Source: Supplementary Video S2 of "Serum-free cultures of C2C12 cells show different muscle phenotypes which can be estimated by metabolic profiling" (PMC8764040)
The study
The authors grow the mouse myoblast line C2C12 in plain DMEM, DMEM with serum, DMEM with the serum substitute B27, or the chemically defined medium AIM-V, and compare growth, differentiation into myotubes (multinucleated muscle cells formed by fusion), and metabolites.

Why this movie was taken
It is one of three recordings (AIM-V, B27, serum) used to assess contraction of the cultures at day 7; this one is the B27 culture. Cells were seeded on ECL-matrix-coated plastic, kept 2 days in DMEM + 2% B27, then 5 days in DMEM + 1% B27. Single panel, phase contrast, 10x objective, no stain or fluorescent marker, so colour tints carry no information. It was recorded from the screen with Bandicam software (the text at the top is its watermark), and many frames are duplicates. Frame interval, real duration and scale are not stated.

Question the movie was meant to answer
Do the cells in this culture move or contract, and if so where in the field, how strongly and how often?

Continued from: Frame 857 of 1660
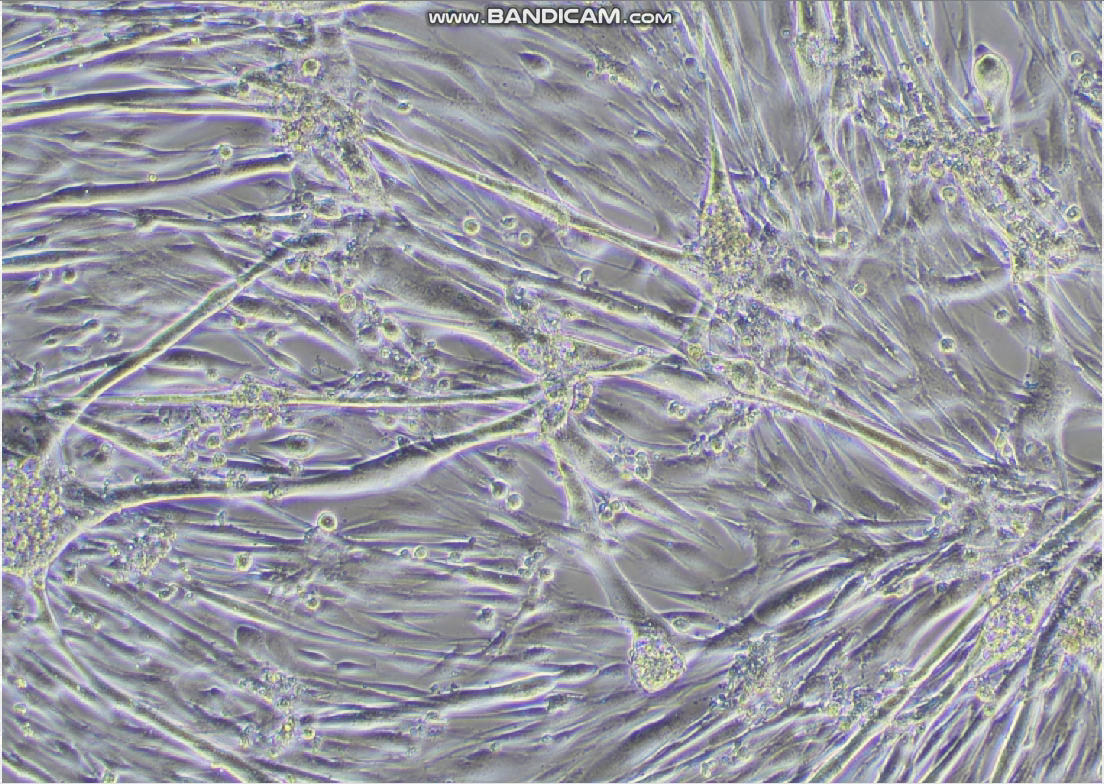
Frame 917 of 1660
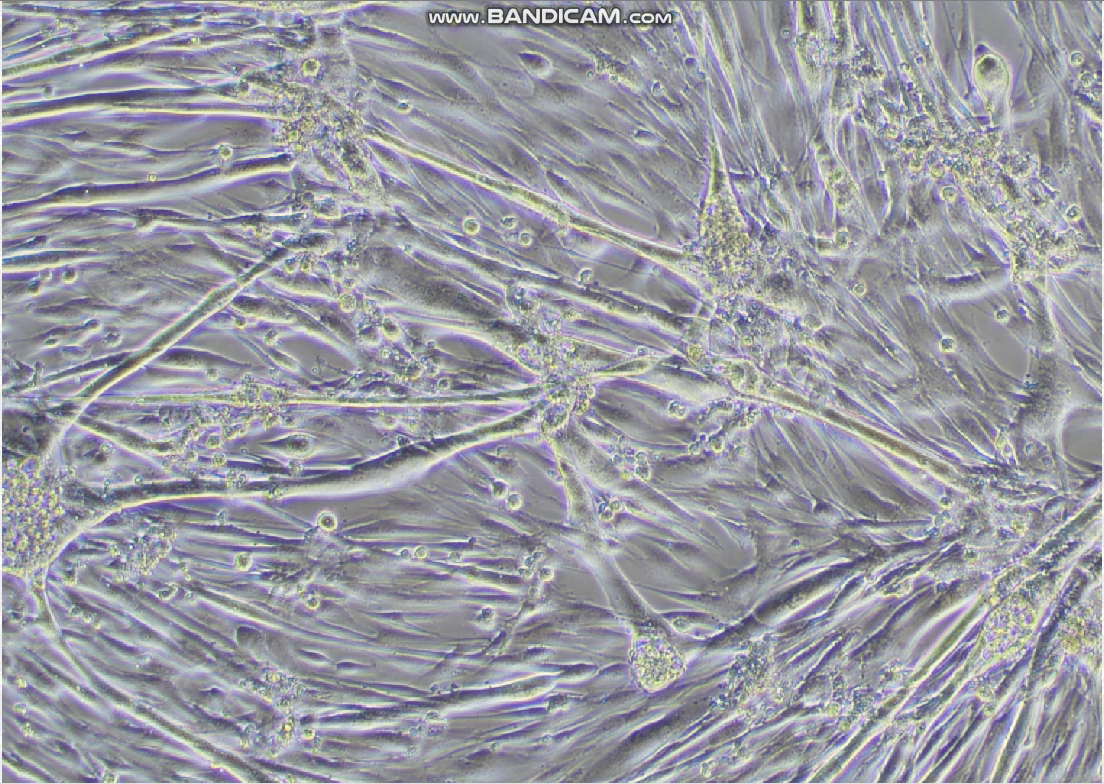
The active site beside the central granular node resumes its local twitching, with two events in this interval, near frames 859 and 913. In each, the short strand and the adjoining edge of the node jump toward the neighbouring granular mass, and the mass moves about half as far toward them. The first begins as the interval opens and is nearly over by 865. The second comes late and has mostly recoiled by the end.

The direction is that of the earlier local twitches, opposite to the recent network-wide pulls, and the large granular clump, the field-edge cells and the knob-ended cell stay still. So the local myotube can fire alone, and excitation in it does not automatically recruit the others. Their amplitude is undiminished after the wide contractions, which argues against damage or fatigue. The strand keeps nearly its own length, again placing the shortening element beyond its far tip. Calcium release followed by reuptake and elastic recoil remains the simplest cause, although no calcium signal is recorded.

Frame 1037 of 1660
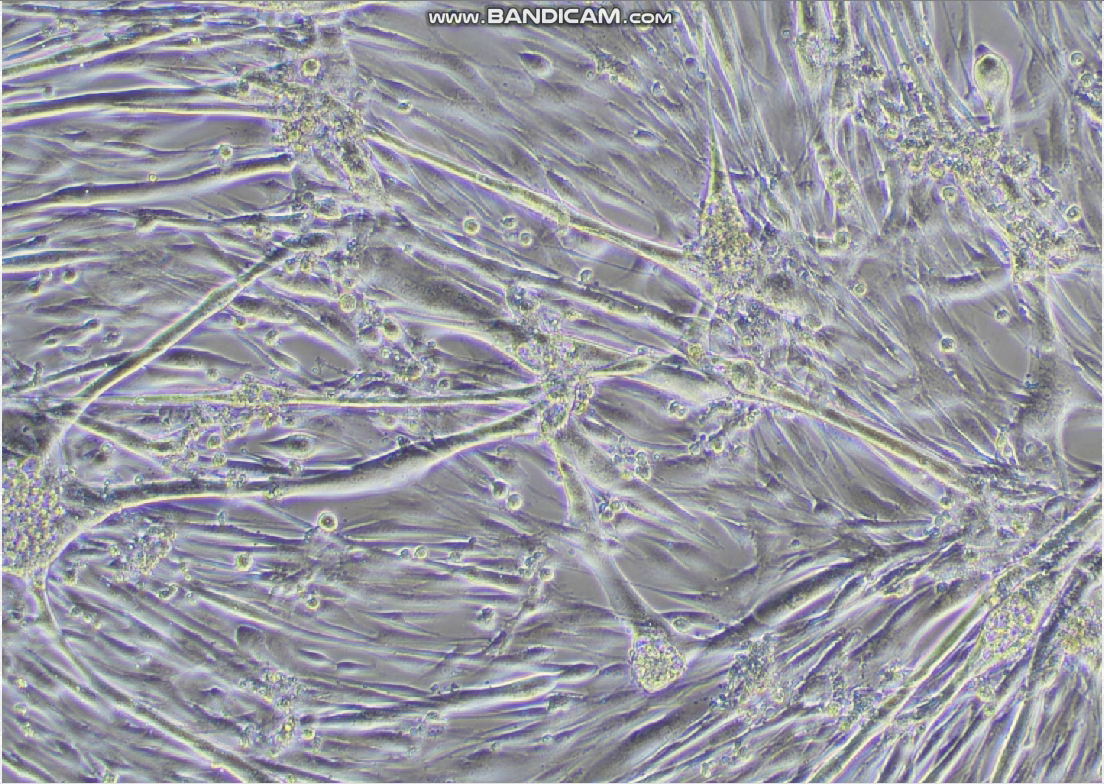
The active site completes its recoil and then twitches once more, near frame 955. The short strand and the edge of the central node again jump toward the neighbouring granular mass, the mass shifts toward them, and all are close to rest within about six frames. They then hold still to the end of the interval.

This is the third such twitch in close succession and one of the strongest, so the local myotube keeps its force from twitch to twitch. Relaxation probably follows as the sarcoplasmic reticulum takes calcium back up, myosin releases actin, and stretched matrix and neighbouring cells restore the length. The neighbours show where the load goes: debris on the straight cable slides toward the node and back, and the cable beyond the granular mass and the thick cell entering the tapered clump each give slightly. The large granular clump at the curved cell's far end and the loose round cells show no displacement, so the wider group stays silent.

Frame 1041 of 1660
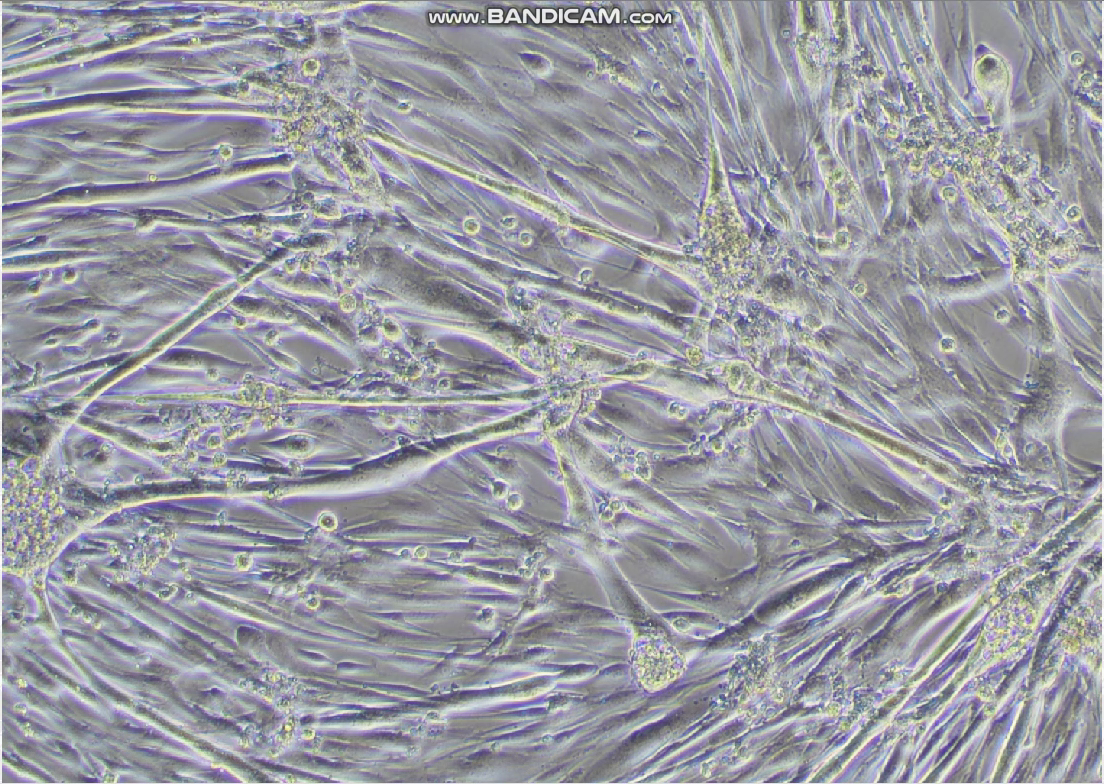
The active site beside the central granular node begins another local twitch. The short strand is unchanged at first, then within a few frames the strand and the node's edge shift together toward the neighbouring granular mass, while the mass sits closer to the node and looks rounder. Such an abrupt change suits calcium release switching on myosin, and is too sudden for crawling or growth. Recoil has not been seen yet, so this is an onset only.

Both ends converge while the strand travels with little change in its own length, so the shortening element probably lies between the strand's far tip and the mass and drags the strand. The debris on the thin straight cable entering the node also slides toward it, so some pull travels along that cable, probably as passive stretch. The knob-ended cell, the thick dark oblique cell crossing that cable and the loose round cells hold still, so the whole field has not drifted.

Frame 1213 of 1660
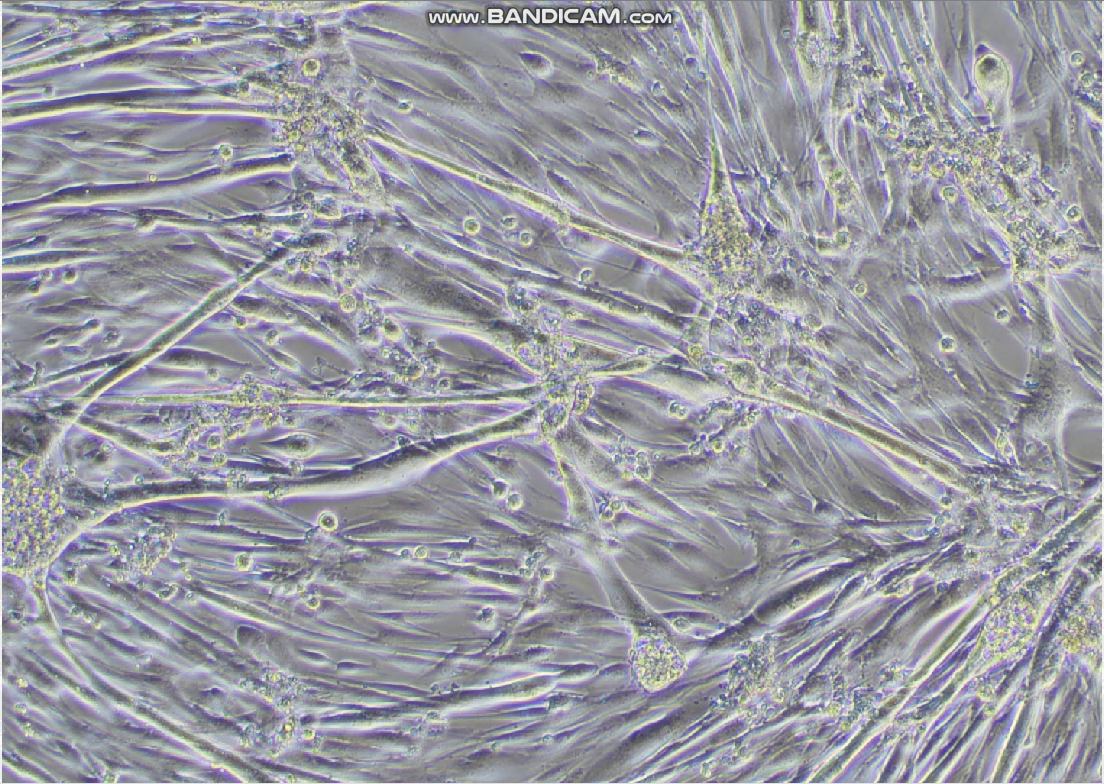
The active site relaxes, completing the twitch that had just begun, and then rests for the whole remainder of the interval. Within about six frames the short strand and the node's edge slide back away from the neighbouring granular mass, and the mass returns the other way. Because both sides recoil and the strand keeps its length, the shortening element most likely lies between the strand's far tip and the mass.

The debris on the thin straight cable also slides back, away from the node. The cable beyond the mass and the thick cell entering the tapered clump release their small shift too. These probably act as passive elastic tethers, stretched by the twitch and restoring the junction once calcium is cleared and myosin lets go. The knob-ended cell, the large granular clump and the loose round cells keep their places, so the reach is limited. The long silence that follows, after several twitches at shorter gaps, again suggests short groups of firing separated by pauses.

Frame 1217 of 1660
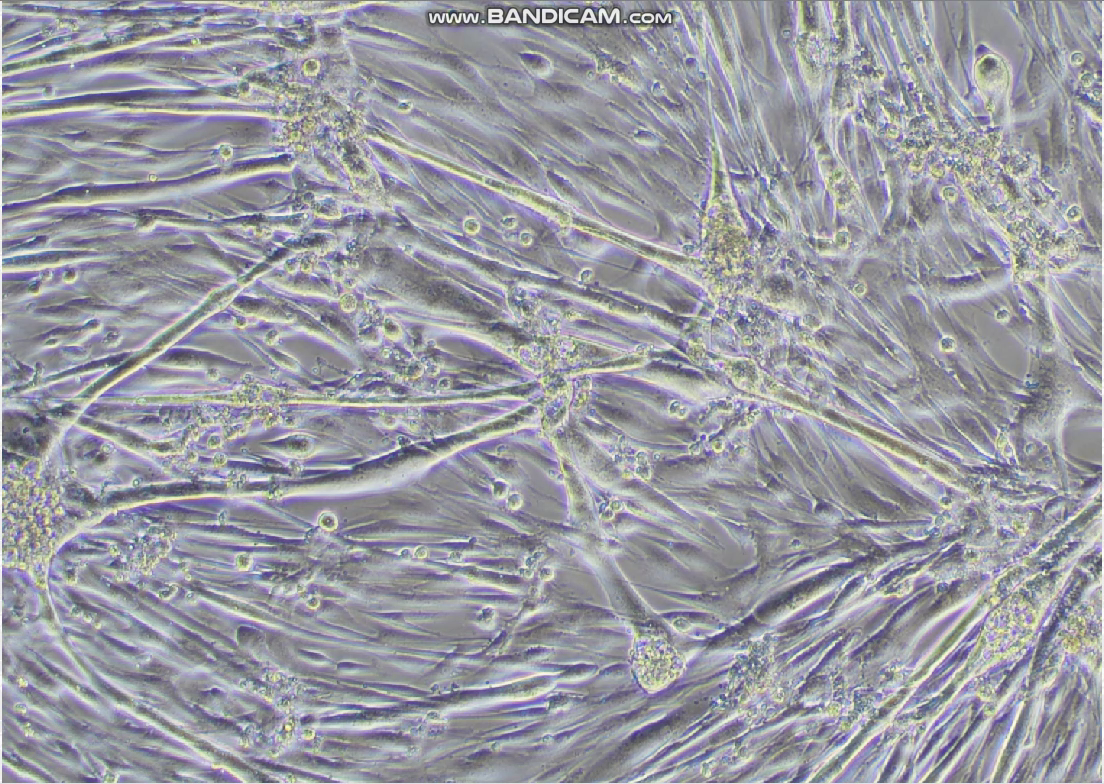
The wider group of myotubes starts a network-wide contraction, ending the long rest. Within a few frames the central node and its short strand are pulled back along the thick cells, away from the neighbouring granular mass, which hardly follows along that line. This is opposite to the local twitches and the same direction as the earlier network-wide pulls. Recoil has not been seen yet.

In the same few frames the large granular clump at the curved cell's far end shifts, the tapered clump above the strand is drawn down with the end of the thick cell that enters it, and thick cells at the field edge move as well. Such scattered sites starting together suggest shared excitation, by fused branches or electrical coupling, with some movement passed on mechanically. An abrupt start suits calcium release that lets myosin pull on actin in several myotubes at once. The knob-ended cell barely shifts and the loose round cells stay put, which excludes drift or a knock to the dish.

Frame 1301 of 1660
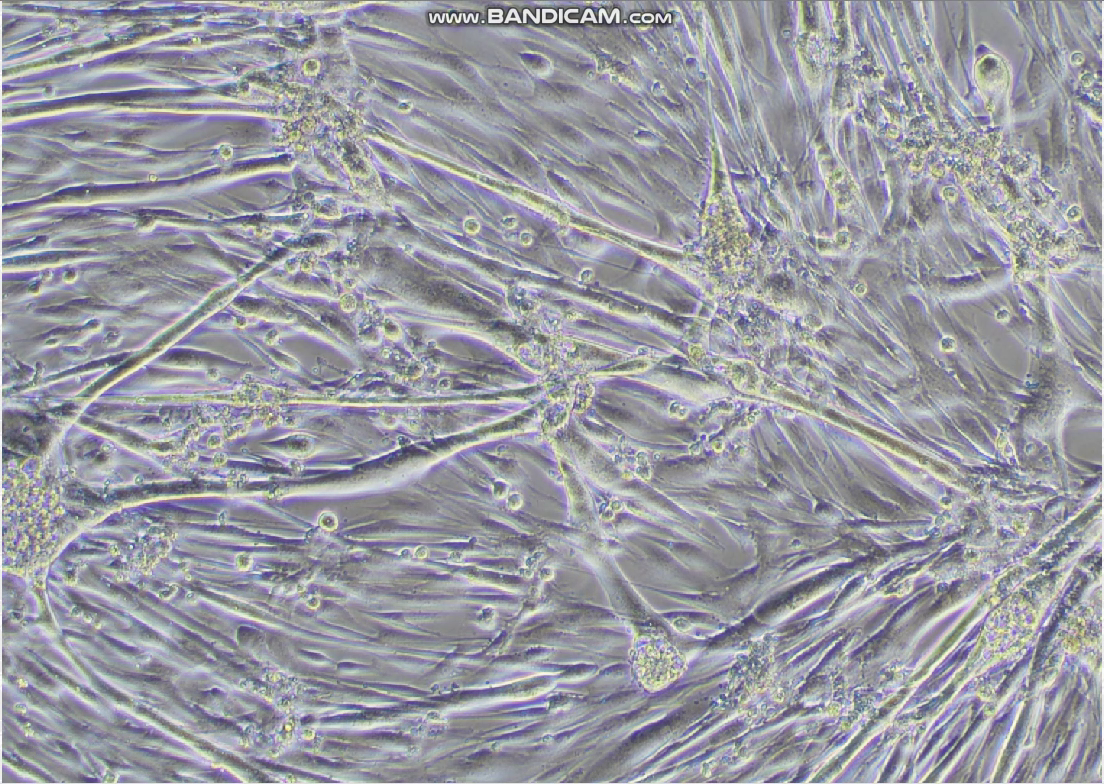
Both groups of myotubes are active in this interval. The network-wide contraction that had just begun recoils by about frame 1231. Near 1252 the wider group contracts again, pulling the node and its strand back along the thick cells and moving the large granular clump, the tapered clump and the field-edge cells together. By 1255 the granular mass beyond the strand has also jumped toward the node, so the local site fires almost immediately after. Near 1288–1291 the local site twitches alone, drawing the strand and the node's edge toward the mass, and by the end all are near rest.

The two pulls act on the node from opposite sides, which is why its edge moves back and forth. When they coincide, the strand returns early toward its middle position because the two contractions oppose each other. The local twitch following within about three frames suggests that the wider contraction triggered it, electrically or by stretch; one coincidence cannot show this. The local twitch near 1291 leaves the large clump and the knob-ended cell still, so the sites can still fire separately. The loose round cells never move.

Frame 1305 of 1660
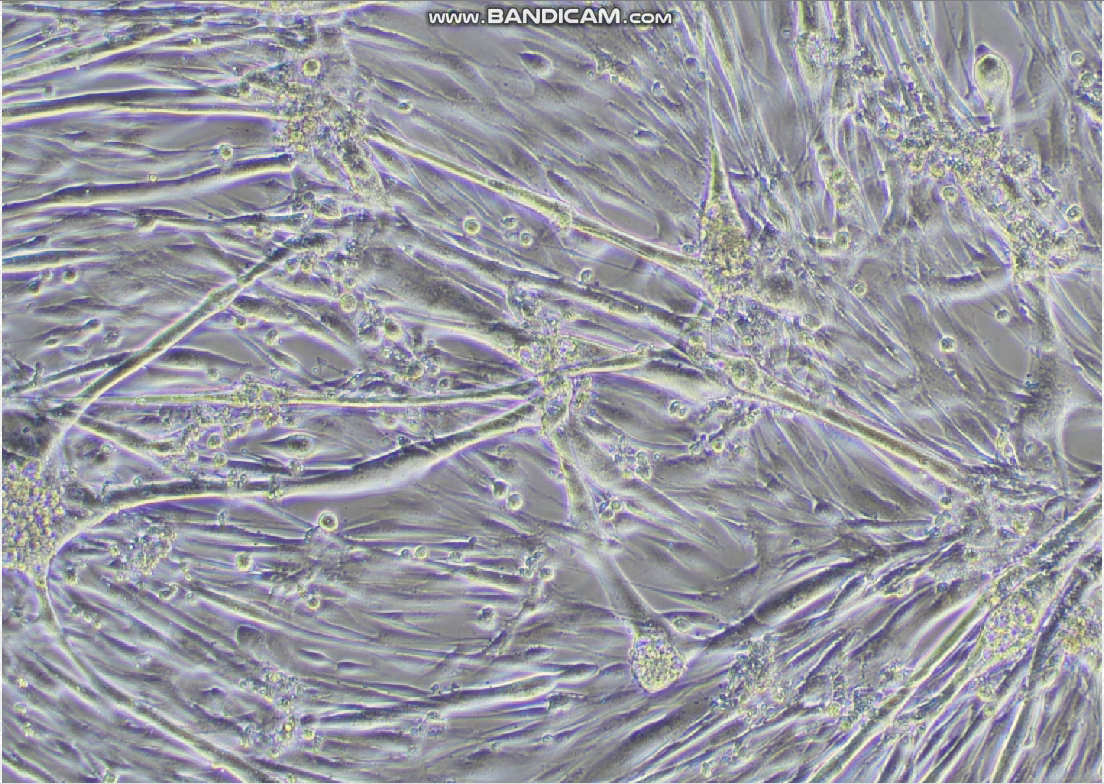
The wider group of myotubes contracts again, and this brief interval holds the onset. By the first moments after the start, the central node and the short strand have been pulled back along the thick cells, away from the neighbouring granular mass, and remain displaced at the end. At the same time the large granular clump at the curved cell's far end, the tapered clump above the strand and the thick cells at the field edge shift in the same pattern as in the other network-wide contractions.

The longer exposed gap beyond the strand is therefore contraction on the far side of the node, not release of the local twitch, which had already ended. The whole strand moves with the node, its far tip included, so it is dragged rather than shortening. Several sites starting within three frames fits shared excitation of linked myotubes, each then releasing calcium and shortening. The knob-ended cell barely shifts and the loose round cells hold still.

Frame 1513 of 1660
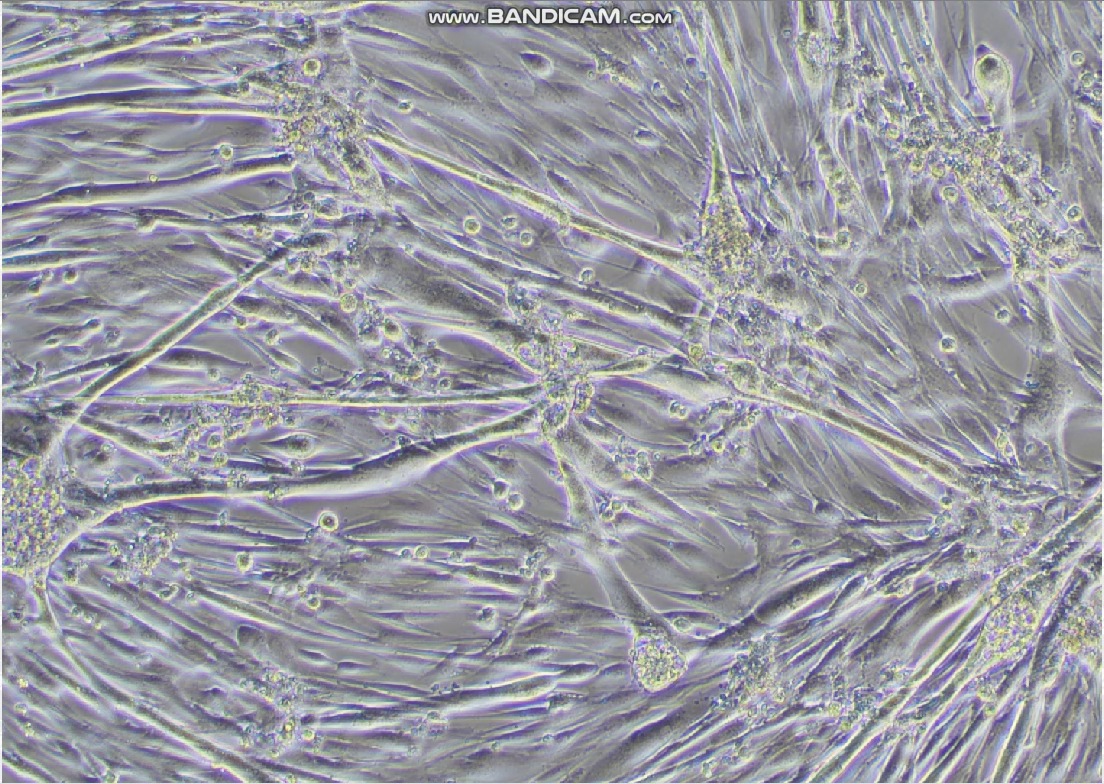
The network relaxes, twitches once more locally, and then falls silent for most of this long interval. The network-wide contraction recoils by about frame 1312, with the node, the strand, the large granular clump and the tapered clump all sliding back. Near 1324 the local site fires alone, pulling the strand and the node's edge toward the granular mass and the mass toward them, and it is back at rest by about 1330.

From there to the end, nothing moves. The outline that the junction holds is the one it returned to after every earlier contraction, so this is the resting form, with passive elasticity and non-muscle actomyosin tension balanced across the anchors, and not a held contraction. Six contractions closely spaced, three wide and three mainly local with one overlapping pair, followed by a long pause, again looks like a burst, as in other cultured myotubes whose spontaneous action potentials come in bursts (PMC5095645). The silence could reflect loss of the trigger or a transient refractory state. The loose round cells and the far side of the field stay still throughout.

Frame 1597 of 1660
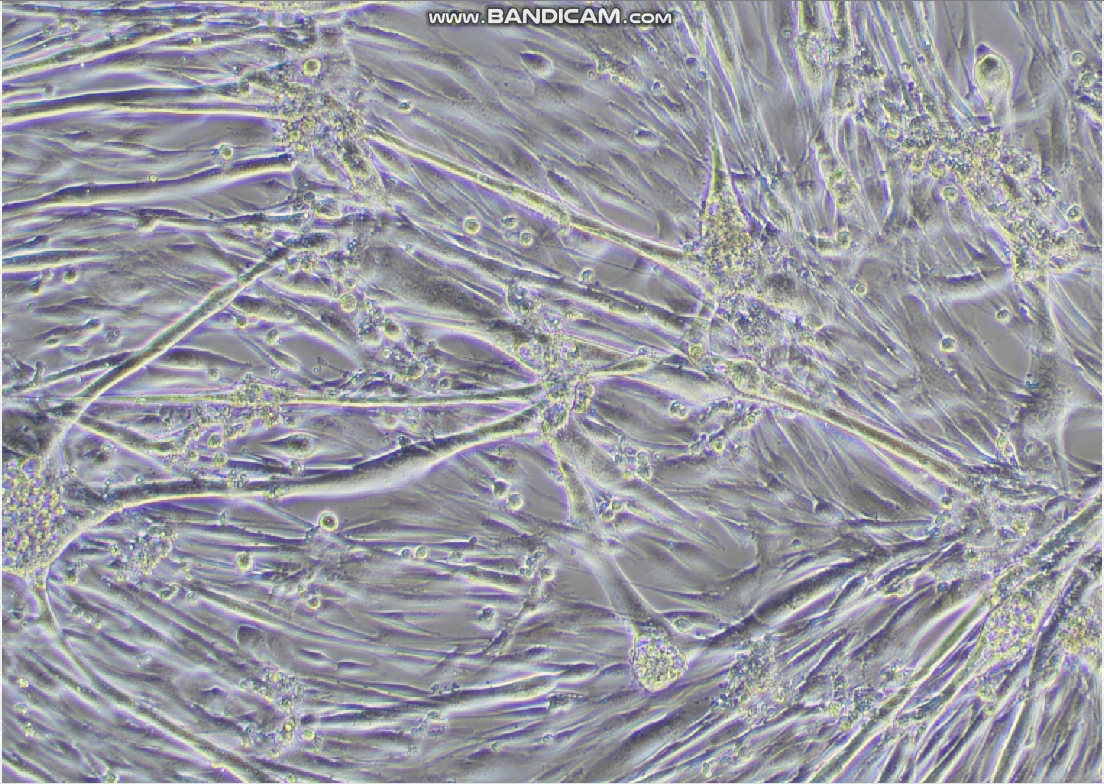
The active site stays at rest throughout this interval, with no contraction anywhere in the network. The central node, the short strand and the neighbouring granular mass keep their resting form. The two thick probable myotubes entering the node, the large granular clump that moves in network-wide contractions, the knob-ended cell and the loose round cells also keep their places.

This extends the longest pause of the recording so far. Passive elasticity and non-muscle actomyosin tension probably balance across the anchors, with no tremor or creep to suggest a contraction held by raised calcium. The myotubes have shown recently that they can contract, so what is missing now is more likely the trigger than the sarcomeres. The silence of the local site and the wider group together is compatible with a shared change in excitability, but two independently quiet groups would look the same.

